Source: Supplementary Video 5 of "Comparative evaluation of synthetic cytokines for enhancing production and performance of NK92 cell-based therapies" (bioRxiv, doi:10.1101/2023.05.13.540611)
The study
The authors engineer NK92, a human natural killer-like cell line, to express different membrane-bound or soluble synthetic cytokines, and compare growth, killing of tumour cells and signalling to neighbouring cells.

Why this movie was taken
It is one of a set of killing assays. Here the NK92 carry only the empty membrane-bound cytokine vector (mbSC backbone), so they express no synthetic cytokine. They were kept without IL2 for 1 day, then mixed with human K562 tumour cells at about 3 NK92 per K562 in a 96-well plate. K562 express mScarlet-I (most likely red). DAPI in the medium marks dead cells (most likely blue). NK92 carry the vector's far-red marker miRFP720, imaged with a Cy5.5 filter (most likely green); the colour key is not given. Single field, 10x objective. The printed clock runs from 0 to 4 h; images were taken every 5 min, but this file has about 25 frames. The two white boxes are not explained. No scale bar.

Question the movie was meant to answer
What happens to the tumour cells and the NK92 over 4 h together, and do any cells become DAPI-positive?

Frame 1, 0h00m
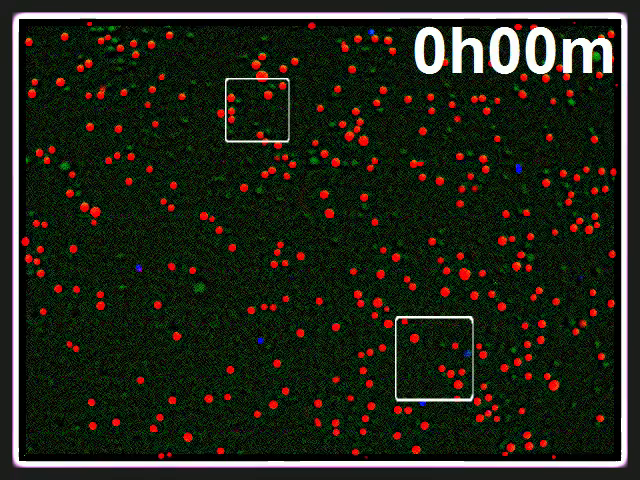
Two human cell lines share this well: K562 leukaemia cells, filled with cytosolic mScarlet-I, and the NK92 killers meant to attack them. K562 display almost no MHC class I, so they give natural killer cells little inhibitory signal. From other work, an NK92 cell that touches such a target forms a synapse, polarises its lytic granules and releases perforin and granzymes. DAPI enters once a membrane fails, and the target's mScarlet can then leak out. NK92 normally depend on IL2, whose JAK–STAT5 signalling sustains survival and cytotoxic capacity. These carry only the empty vector and have had a day without IL2, so the test is how much killing persists without cytokine support.

At the start, the K562 population looks largely intact: a couple of hundred round, bright cells lie scattered singly or in small groups, still holding their mScarlet. Only a handful of cells are DAPI-positive, and these show no obvious mScarlet. They could be dead NK92 or K562 that have already lost their protein, and they set the baseline of death. The NK92's miRFP720 barely exceeds background, so far fewer are visible than the 3:1 mix implies; many are probably present but undetected or still settling. Contacts therefore cannot yet be judged reliably.

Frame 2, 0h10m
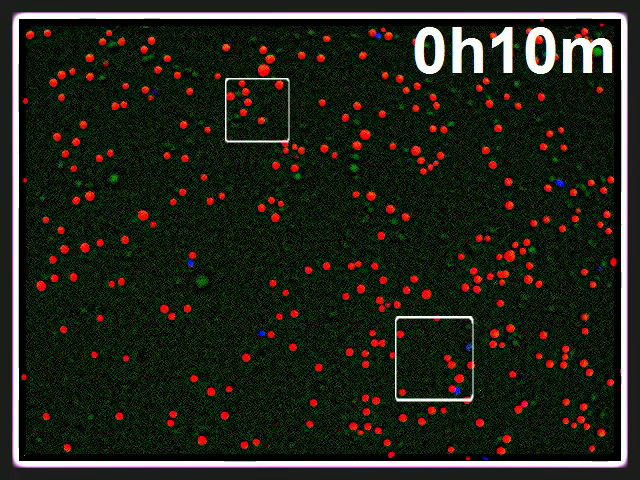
The mixture is still in its encounter phase, with no clear sign that killing has begun. The K562 remain round and mScarlet-filled in roughly the same numbers, so their membranes are still holding cytosolic protein.

Both cell lines grow in suspension, and the K562 have been rearranged by several cell diameters. The DAPI-positive cells appear to have shifted by similar amounts in places, and dead cells cannot crawl, so drifting medium and settling probably moved most cells. Individual K562 therefore cannot be matched with confidence across this gap.

DAPI-positive cells number only slightly more than before, still under about ten, and lack obvious mScarlet. One now lies against an intact K562, but it could have drifted there. The few detectable NK92 remain faint, some close to K562, yet closeness does not show a synapse. In other NK assays, adhesion, granule polarisation and membrane failure can take minutes to hours, so little early death is unsurprising and does not yet reveal the effect of IL2 withdrawal.

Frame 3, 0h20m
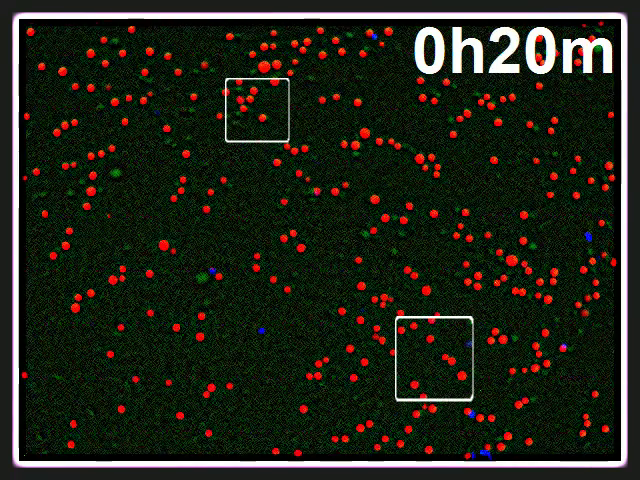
The killing phase may now be starting: a few K562 carry DAPI and mScarlet together, one near the middle of the field and one toward its right side most clearly. This mixed signal would fit a freshly permeabilised target, in which DAPI has reached the DNA before the cytosolic protein has leaked away. Perforin and granzymes from an NK92 could do this, but so could spontaneous death, or a dead cell lying over a live K562. The next frames should distinguish these, because a truly permeabilised cell should dim in mScarlet.

Nearly all other K562 remain round and bright. Drift still rearranges them, and the DAPI-positive clump at the lower edge was already partly in view, so it is not new killing. One dead cell and its K562 neighbour, beside the lower box, appear to have moved together, hinting at adhesion rather than chance contact. The detectable NK92 stay faint, so no killer can be assigned to these candidates.

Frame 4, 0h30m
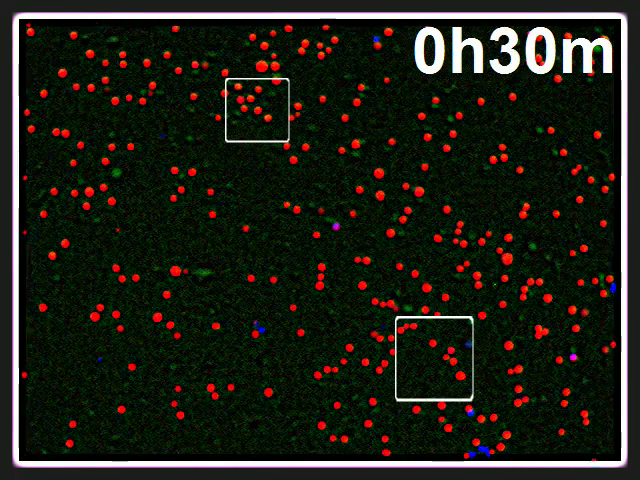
The strongest evidence for K562 membrane failure so far is two isolated cells, one near the middle of the field and one toward its right side, that now carry strong DAPI and mScarlet together. They are probably the two earlier candidates, displaced by drift. Because both signals fill the same round body, a dead cell lying over a live target is now less likely. DAPI has reached the nucleus while much of the mScarlet remains, so the predicted leakage is incomplete or slow. A faint miRFP720 patch lies beside the central cell, which could be its killer, but spontaneous death remains possible.

One detectable NK92, left of centre, has gone from rounded to elongated while staying nearly in place as a K562 pair drifted toward it. This suggests a settled cell that is polarising or spreading, though no synapse is resolved. Nearly all K562 still hold their mScarlet, so without IL2 or a synthetic cytokine, detectable killing is sparse at 30 minutes.

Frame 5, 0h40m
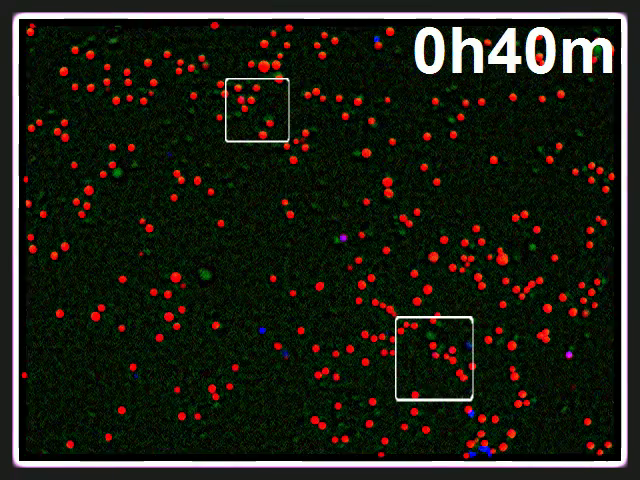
DAPI is beginning to enter more K562, and the early signs cluster near NK92. Inside the lower box, two mScarlet-filled K562 now have a weak DAPI tint, where one was faintly tinted before, and miRFP720-positive bodies lie among them. A K562 in the upper box shows a similar tint. These cells are probably at the start of membrane failure, though the signal is weak and must strengthen to confirm it.

The central dead K562 now has less mScarlet relative to DAPI, as expected if cytosolic protein is leaking through a failed membrane. The one at the right keeps much of its mScarlet, so leakage differs between cells. A faint NK92 stays beside the right-hand cell through their small shift, suggesting an attached pair, but not proving that it was the killer.

The elongated NK92 left of centre has rounded up again, so its earlier shape was transient and is poor evidence for a synapse. Most K562 remain intact.

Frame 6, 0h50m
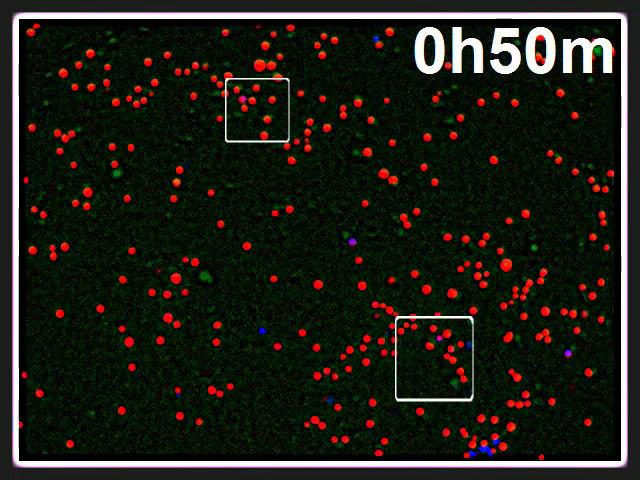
The K562 that had only a hint of DAPI are now progressing to membrane failure. The tinted cell in the upper box has stayed almost in place and its DAPI has clearly strengthened. In the lower box one K562 is now distinctly double-positive, probably one of the earlier pair, while another remains only weakly tinted. The boxes therefore seem to mark targets dying at different rates.

The right-hand dead K562, which had kept much of its mScarlet, now shows DAPI more strongly relative to it, so its cytosolic protein is leaking too. The central one continues the same way. Leakage thus takes tens of minutes, perhaps because the pores are small or resealing is partial, though this movie cannot tell.

Faint NK92 signal remains beside both cells despite small shifts, which favours attached killer–target pairs over chance proximity, though the lethal hit itself is not visible. Most K562 remain mScarlet-filled, so killing without cytokine support is real but still sparse.

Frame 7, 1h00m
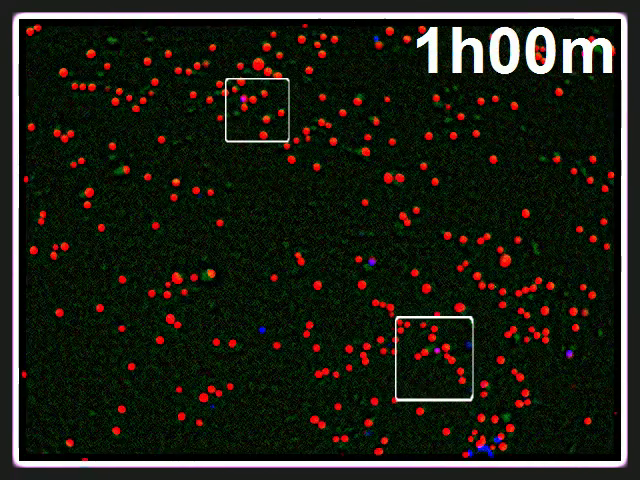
NK92 appear to stay with some targets after membrane failure, though flow probably moves the dead cells. The central DAPI-positive K562 has travelled about four cell diameters in ten minutes while intact K562 around it stayed nearly still. Dead cells cannot crawl, so an attached NK92 could be pulling it. But another DAPI-positive body, with no NK92 visible beside it, apparently moved even farther over the same interval, so loosely settled dead cells seem to drift past live cells that are held to the floor or to each other. Faint miRFP720 still lies against the central cell, now on a different side, which fits a rotating or loosely attached pair.

New contacts are also forming. The NK92 left of centre, previously alone, now overlaps a K562, and another in the upper left has one pressed against it. Both targets keep their mScarlet without clear DAPI, so these could be early synapses or simple adhesion.

The double-positive K562 in each box persist, so their membrane failure looks lasting. Just right of the lower box, another K562 has a faint DAPI tint, a candidate for the next death. Most targets remain intact, so killing is still slow.

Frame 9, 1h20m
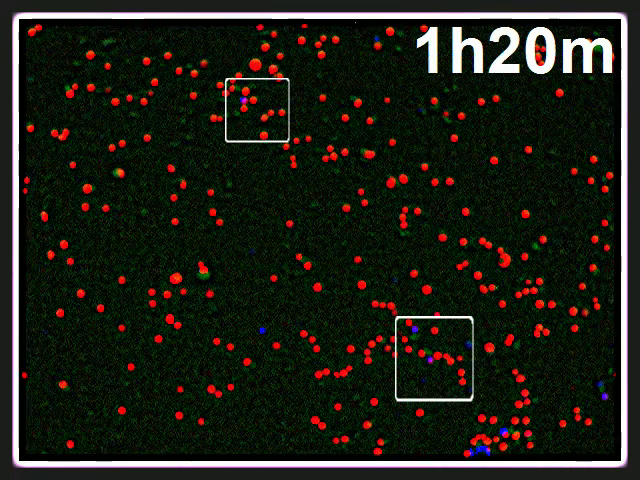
The targets already hit are moving into late membrane failure, while recruitment of new K562 deaths stays slow. The double-positive cell in the lower box has lost about a third of its mScarlet since 1h00 while DAPI stays strong, so cytosolic protein keeps draining through a membrane that does not recover. The upper-box cell also holds strong DAPI but remains mixed; live K562 touch it, so its mScarlet cannot be read cleanly. Faint miRFP720 remains next to the dying cell in the lower box, consistent with an attached killer.

The former central dead K562 has probably drifted into the lower box, covering some eight cell diameters in the first ten minutes and then slowing, with faint miRFP720 still close by. The right-hand one made a similar shift later, and some intact K562 also moved the same way. Flow carrying loosely settled cells explains this speed better than pulling by an NK92.

The upper-left NK92–K562 pair stays together without clear DAPI, so contact has not produced detectable lysis. The tinted candidate beside the lower box shows no convincing progression. Weak granule delivery after IL2 withdrawal could explain this, but a cytokine-supported comparison is needed.

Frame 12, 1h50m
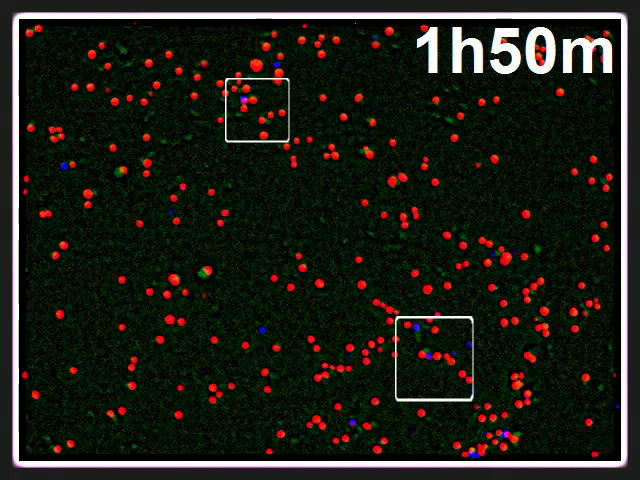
The K562 already hit are nearing the end of membrane failure, while other targets stay intact despite lasting NK92 contact. In the lower box, both permeabilised K562 have lost most of their mScarlet and now show mainly DAPI. The central one still has faint miRFP720 beside it, so its killer may not have detached. The upper-box cell remains mixed, its DAPI and mScarlet slightly offset, so an adjacent live K562 may supply some of the mScarlet.

Two NK92–K562 pairs, upper left and left of centre, have lasted about 50 minutes without clear DAPI. The left-of-centre partners shift around each other but stay together, which suggests adhesion without effective lysis, perhaps because granule delivery is weak after IL2 withdrawal.

One newly seen double-positive K562, below and left of the lower box, moves and loses mScarlet relative to DAPI within ten minutes, making it the best new death candidate, though it may have been hit elsewhere and drifted in. In the left half, an isolated K562 has just taken on a weak DAPI tint, a possible start of membrane failure. Two other DAPI-positive cells drifted in without mScarlet, so they are not new killing.

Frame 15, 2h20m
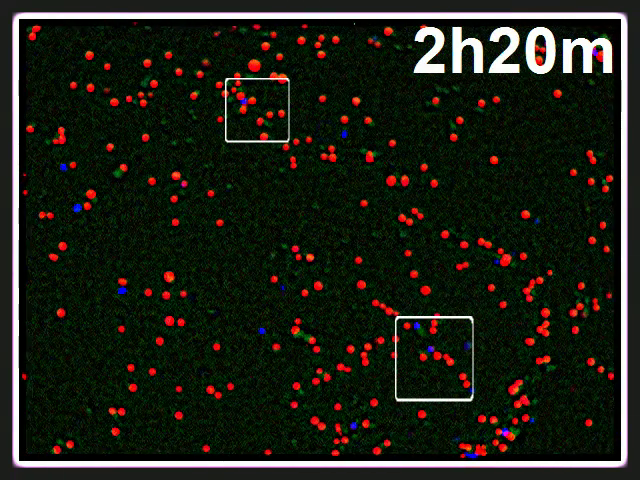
The permeabilised K562 have nearly finished losing cytosolic protein, while conversion of new targets remains slow. In the lower box both dead cells keep strong DAPI over only traces of mScarlet. The upper-box cell looks more DAPI-dominated at 2h10 and 2h20 than at 2h00, but live K562 crowd it on several sides and shift as it changes, so altered overlap could produce this without further leakage. The recent candidate below and left of the lower box is also now mainly DAPI, supporting lasting membrane failure.

One small K562 in the left half, standing clear of its neighbours, has a DAPI tint that has grown since 1h50 while its mScarlet stays high. DAPI is therefore entering slowly, with little protein escaping yet, as a small or partly repaired membrane lesion would allow. Another K562 near the centre has probably acquired a weaker tint.

The left-of-centre NK92–K562 pair apparently travelled many cell diameters together, so adhesion withstands drift. The NK92 is now elongated and reaches toward a second K562, yet neither target shows clear DAPI. The upper-left pair also persists without lysis. Binding thus seems less limiting than delivery of a lethal hit, at least in these pairs.

Several DAPI-positive cells without mScarlet merely drifted through or into the field, so counting them would overstate new killing.

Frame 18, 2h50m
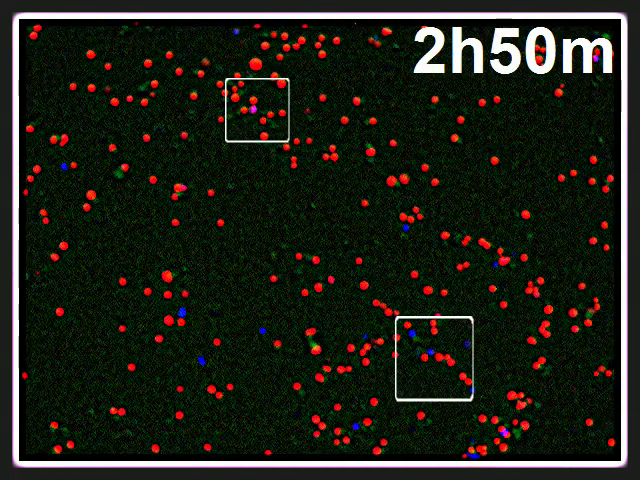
An NK92 itself now appears to be dying beside a target. In the lower box, a miRFP720-positive cell lay against the central permeabilised K562; by 2h40 to 2h50 a weak DAPI signal fills a body in its place that still carries miRFP720. The most likely reading is that this NK92 has lost membrane integrity. A day without IL2 could leave NK92 prone to spontaneous death; damage during its own attack is another possibility, and the movie cannot separate them.

The K562 beside it has lost its last clear mScarlet and now shows essentially only DAPI. In the upper box the DAPI-positive body has shifted between its live neighbours and mScarlet is strong there again. A dead cell is unlikely to refill with leaked protein, so overlap or a change in focus is likelier.

The tinted K562 in the left half continues to gain DAPI and still keeps its mScarlet; faint miRFP720 now lies beside it. A K562 right of centre is newly tinted next to a DAPI-only body, so overlap remains possible. The one near the centre drifts several diameters and stays only weakly tinted.

The left-of-centre NK92 now bridges two K562 and the upper-left pair persists, all without clear target DAPI. Three DAPI-only bodies travel the same way past mostly stationary K562, as expected for loose dead cells carried by flow.

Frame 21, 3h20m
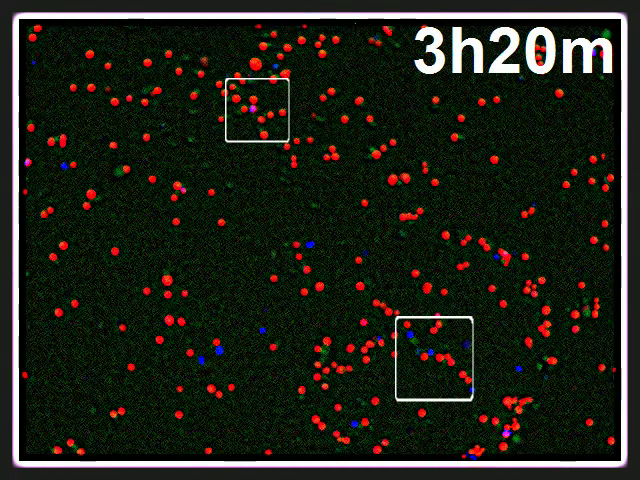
K562 death remains slow, while the NK92 that failed in the lower box takes up more DAPI. Its DAPI has strengthened since 2h50 in a body that still holds miRFP720, which supports lasting membrane failure of the NK92 rather than a passing overlap. So at least one probable killer dies during the assay.

Other NK92 contacts persist and gather more targets. The left-of-centre NK92 and its K562 partners shift toward the lower box and join a group of intact K562, still without clear target DAPI. Just right of the upper box, another NK92-contacted K562 gains a mScarlet-filled neighbour, again without lysis. Adhesion therefore keeps outlasting effective killing, probably through weak granule delivery, although an inhibited or exhausted NK92 would look the same.

The small K562 in the left half is now clearly double-positive, its DAPI having risen further with its mScarlet still high. This is slow permeabilisation with little protein loss, with faint NK92 signal close by. A double-positive cell at the left edge probably drifted in, so it is not counted as a death in view. In the group right of centre, the K562 tint has strengthened and holds, but DAPI-only bodies beside it make overlap possible.

The K562 dead in the boxes barely change, while one loose DAPI-only body travels past the lower box.

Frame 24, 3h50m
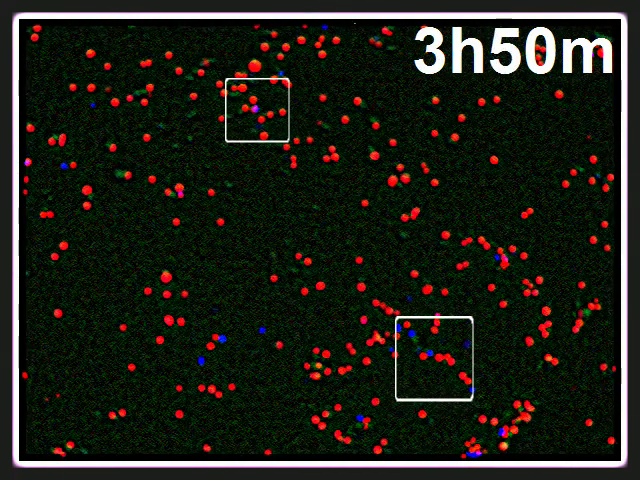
Killing stays sparse as the assay nears its end, and the clearest progress is slow DAPI entry into targets already affected. The small double-positive K562 in the left half keeps gaining DAPI without clear mScarlet loss and has moved back against an intact K562, with faint miRFP720 nearby. The tinted K562 right of centre also keeps its mixed signal and looks more strongly double-positive by 3h50, so membrane failure there is more plausible, but the DAPI-only body beside it still prevents certainty.

In the lower-right cluster, the mixed DAPI–mScarlet signal separates by 3h30 into a DAPI-only body next to a mScarlet-filled K562. This is best read as a dead cell that had been lying over a live one, so it is not a new target death, even though NK92 signal lies close.

The NK92 in the lower box keeps a weak DAPI signal. In the upper box a fainter DAPI body has appeared between two K562, where miRFP720 lay at 3h20; a second dying NK92 is possible, but the signal is near the detection limit.

NK92-containing groups near the lower box and at the right edge rearrange but persist without clear new target DAPI. Just right of the upper box, a K562 neighbour has left, so not all grouping is stable adhesion. A DAPI-only body drifts to the lower box and is not new killing. Most K562 remain intact, as expected if cytokine-deprived NK92 bind more readily than they kill.

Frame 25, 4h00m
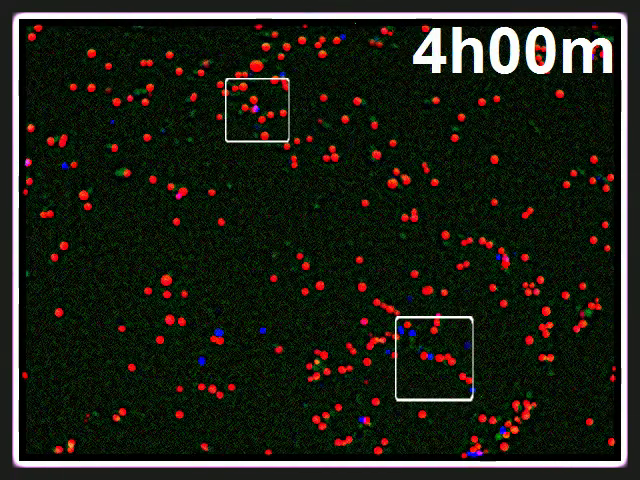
By four hours, the NK92 have left most K562 intact, and this last interval brings no secure new death. Near the bottom, a DAPI-positive body now overlaps a K562, but it was already beside that cell, so this is probably contact rather than fresh membrane failure. The mixed-signal K562 right of centre and the small one in the left half stay double-positive and still hold mScarlet, so they are leaking slowly rather than newly hit. A K562 in the small group below the right-of-centre cell keeps only a weak tint, and faint DAPI has crept up in K562 generally, so weak tints alone are poor evidence of killing. The boxed dead K562 persist, as lasting permeabilisation predicts. The probable dying NK92 in the lower box is still visible.

Only about 4% of mScarlet-holding K562 (7 of 185) now carry clear DAPI. In the companion movie of K562 alone, none of 177 did at four hours, although DAPI-only bodies settled into view there too. That favours some NK92 killing here. With mbIL2-expressing NK92 the share was about 28%, while with mbIL15 it was about 4%, so only the mbIL2 field shows a marked gain by four hours. These are single fields with their own display scaling. DAPI also misses targets committed to apoptosis with intact membranes, and limited granule delivery after IL2 withdrawal remains only a plausible reason for the weak killing.

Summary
NK92 can kill K562 by forming a synapse and releasing perforin and granzymes (known from other work). Here DAPI entry and mScarlet loss report only the end of that process, membrane failure. At 0h00m almost all K562 held their mScarlet, and the few DAPI-positive cells showed none. Mixed DAPI–mScarlet K562 appeared from about 0h20m and were clear by 0h30m. One K562 in each box became clearly DAPI-positive between 0h40m and 1h00m, and an already permeabilised K562 probably drifted into the lower box by 1h20m. The two in the lower box lost their mScarlet over roughly one to two hours, leaving essentially only DAPI by 2h50m. A K562 in the left half behaved differently: DAPI rose steadily from 1h50m to 4h00m while mScarlet stayed high. The upper-box cell still looks mixed at 4h00m among live neighbours, so its protein loss is unresolved.

In the lower box, an NK92 beside a dead K562 probably became DAPI-positive itself from about 2h40m. Other detectable NK92 stayed with K562 for long periods without clear target DAPI, including a pair left of centre from about 1h00m that later joined a larger group. By 4h00m most K562 remained mScarlet-filled. Drift moved cells widely, and DAPI-only bodies kept entering the field.

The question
Partly answered. Some K562 become DAPI-positive, but they are a small minority: at 4h00m about 4% of mScarlet-holding K562 carry clear DAPI, plus a few already emptied. In the companion movie of K562 alone no mScarlet-holding cell crossed the same level at 4h, so spontaneous death alone is a less likely explanation, and faint miRFP720 beside several dying cells fits killing; still, no lethal hit is seen. The mbIL2 movie reached about 28%, but the mbIL15 movie only about 4%. These are single fields with separate display scaling, so they do not measure the cytokine effect. For comparison, NK-92 grown with IL2 killed up to about 2.7 K562 each over 8 h in a chromium-release assay (PMC8976335). Most NK92 are too faint to follow; at least one probably lost membrane integrity. DAPI-only bodies could be dead NK92 or emptied K562, and they also settle into view in K562 alone, so counting them would overstate killing.

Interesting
First, some NK92–K562 contacts outlast an hour, one about three hours, without clear target DAPI. Granule delivery may fail after adhesion, or the target may resist or repair damage. The contacts are moderately certain, the cause is a guess. Imaging LysoTracker-loaded granules, calcium and surface CD107a, with and without IL2, would separate these.

Second, permeabilised K562 lose mScarlet over very different times: some empty within one to two hours, while the left-half cell took up DAPI for two hours with little loss. Lesion size, membrane repair or protein retained in a shrunken body could explain this. Confidence is moderate for the lower box and left-half cells and low elsewhere, because overlap with live K562 is common. Confocal imaging with dextrans of different sizes, and calcium chelation to block repair, would test it.

Third, an NK92 next to an emptied K562 gained DAPI while keeping miRFP720. It may have died from IL2 deprivation or from damage during its own attack. Confidence is moderate for its death and low for the cause, since it is one faint cell. Following NK92 alone without IL2 beside NK92 with targets, using a brighter effector label, would distinguish these.

